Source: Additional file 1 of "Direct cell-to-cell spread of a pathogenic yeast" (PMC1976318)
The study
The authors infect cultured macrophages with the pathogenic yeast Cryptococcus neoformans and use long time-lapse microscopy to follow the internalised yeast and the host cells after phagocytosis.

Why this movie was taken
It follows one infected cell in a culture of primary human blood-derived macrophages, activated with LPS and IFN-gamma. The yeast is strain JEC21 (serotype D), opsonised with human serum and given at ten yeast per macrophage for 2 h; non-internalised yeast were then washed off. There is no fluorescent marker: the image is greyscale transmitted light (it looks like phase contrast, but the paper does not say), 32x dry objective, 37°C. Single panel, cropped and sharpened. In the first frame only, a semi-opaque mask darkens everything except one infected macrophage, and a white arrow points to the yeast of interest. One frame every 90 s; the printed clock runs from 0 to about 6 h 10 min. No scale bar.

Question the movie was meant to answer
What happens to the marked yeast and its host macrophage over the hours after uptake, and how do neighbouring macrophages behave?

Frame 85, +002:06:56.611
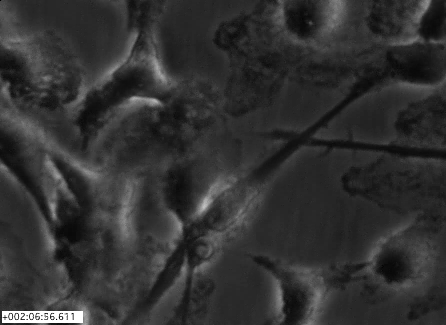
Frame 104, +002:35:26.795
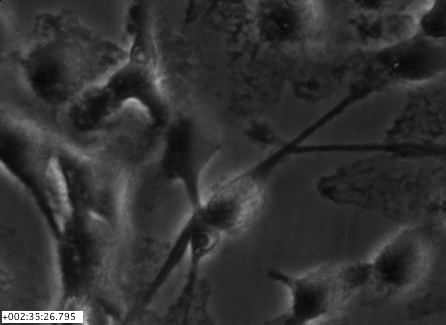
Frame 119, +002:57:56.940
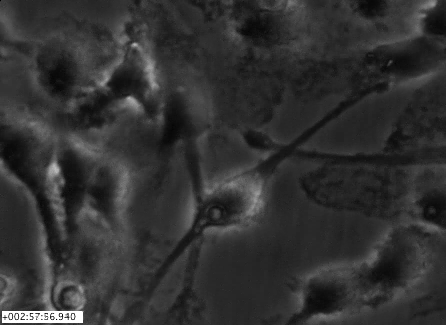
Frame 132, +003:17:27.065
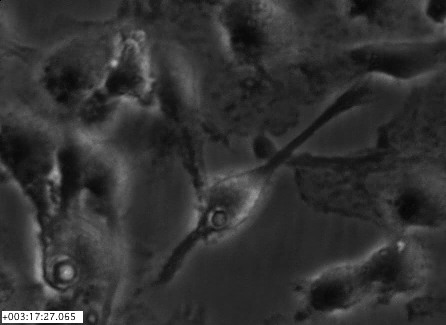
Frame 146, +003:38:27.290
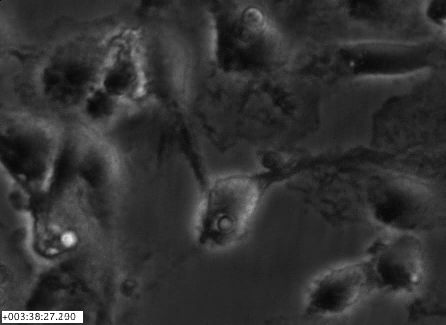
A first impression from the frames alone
The marked yeast passes from one living macrophage's outline into another's, with no visible free stage. Seen: the yeast sits in the pocket at the top of the host's stalk (frames 104-106) and lies inside the neighbour's compact body by frame 113. It stays there as the two cells separate. Neither the visible donor process nor the recipient swells or loses contrast, and no free yeast appears. Established: lateral transfer of Cryptococcus has been described, so the event may be what this study set out to show. Inference: the final step takes minutes after about an hour of waiting at the junction. That looks more like a switch than slow drift. Membranes are unmarked, so fusion, coordinated expulsion with re-uptake, and overlap remain open.

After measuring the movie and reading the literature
Yeast passes directly between two living macrophages
In one marked event, a yeast inside one immune cell waits at the contact with a neighbour and then moves into the neighbour within minutes without being seen loose outside; this is the event the source paper was written to report.

First, what is missing: nothing here can test the membrane route. There is no membrane dye, z-stack, fast imaging or control movie, and the donor's body lies mostly outside the frame, so its health is also untested.

What is seen, in the 1 of 1 marked yeast, is a change of host. Up to frame 108 the yeast sits in a rounded pocket at the end of the donor's stalk, with a bright line between it and the recipient's dark body. By 109-110 that line has gone. In 112-113 the yeast is inside the recipient's body, while a bright crescent, probably the empty pocket, remains on the donor stalk and collapses by 115-116. The donor process withdraws, and the yeast stays with the recipient to the end, about 3 h 20 min.

The two steps at 111-113 were 5.9 and 6.2 pixels. Steps before frame 104 had a median of 1.0 pixel, and none of 128 steps after frame 119 exceeded 5.2. Field shift was at most 0.4 pixel and no frames repeat. Several results temper the word switch. Steps of 3.9-4.7 pixels already occur at 104-109, so the advance takes about 13 minutes with a fast end. Positions before frame 112 are uncertain, and the yeast's core turns from dark to bright at the step, which could be a focus change. A rough recipient area shows no swelling, but its brightness rises briefly to about 80 from 70-74, and the donor stalk measurement was too noisy to use.

The one other movie, with another strain and a mouse cell line, has the same outcome by eye, though a surface yeast hides part of the crossing. Both movies were picked to show transfer, so they say nothing about frequency; the paper gives 4 of 177 infected human macrophages.

The source paper reports exactly this event as its main result, in its title, Figure 1 and movie caption: contact at 85 min, transfer from about 160 min, seven minutes for the process. A companion paper reports it in mouse macrophages. The source asserts fusion; a 2022 paper attributes such transfer to sequential exocytosis and phagocytosis between adjacent cells. The first reader was right to leave this open. What remains undiscussed is the leftover crescent and a mismatch of a few minutes between one figure label and the clock. Neither makes a new finding: the observation is sound, but it is the published headline.

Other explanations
1. Overlap in projection, yeast still in the donor: about 3%. For: the donor moves under the recipient; no z-stack. Against: the visible donor stalk withdraws and the yeast stays about 3 h 20 min.
2. Yeast already in the recipient before 104: about 2%. For: over an hour of contact. Against: a pocket continuous with the donor stalk encloses it until about 111 and is left behind.
3. Yeast taken up inside a pinched-off donor fragment (one of the membrane routes, within the 95%): about 15%. For: concentric rims. Against, weakly: a crescent stays on the donor stalk at 113-114. Cannot be tested here.
4. Brief extracellular stage between frames: a visible free yeast is not seen in any frame of 104-119, but a sealed expulsion and uptake within 90 s is not excluded.
5. Stage drift or splice: excluded (shift at most 0.4 px; no duplicates).

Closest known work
PMC1976318 (source, opened): the nearest; identical event, cells and times; it commits to fusion. Nothing of substance is left as new beyond the undiscussed leftover crescent.
PMC1988836 (passages opened): same process in murine macrophages, about 2% of infected cells, not seen with cytochalasin D, heat-killed yeast or beads; differs in host cell and 4-min sampling.
PMC9302974 (passages opened): calls it Dragotcytosis, attributes it to sequential exocytosis and phagocytosis between adjacent macrophages (citing earlier work not opened) and tests triggers.
PMC6746390 (passages opened): tethered transfer of Talaromyces and Aspergillus conidia from neutrophils to macrophages; related, different cells and fungi.

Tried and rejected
Hough-circle tracking locked on to the junction and donor rim and was discarded. An unseeded symmetry tracker slid off the yeast before about frame 103, so its earlier positions were dropped. A line kymograph mixed yeast and rim. Local patch registration gave no useful motion signal. Stalk width was too noisy to test donor swelling.

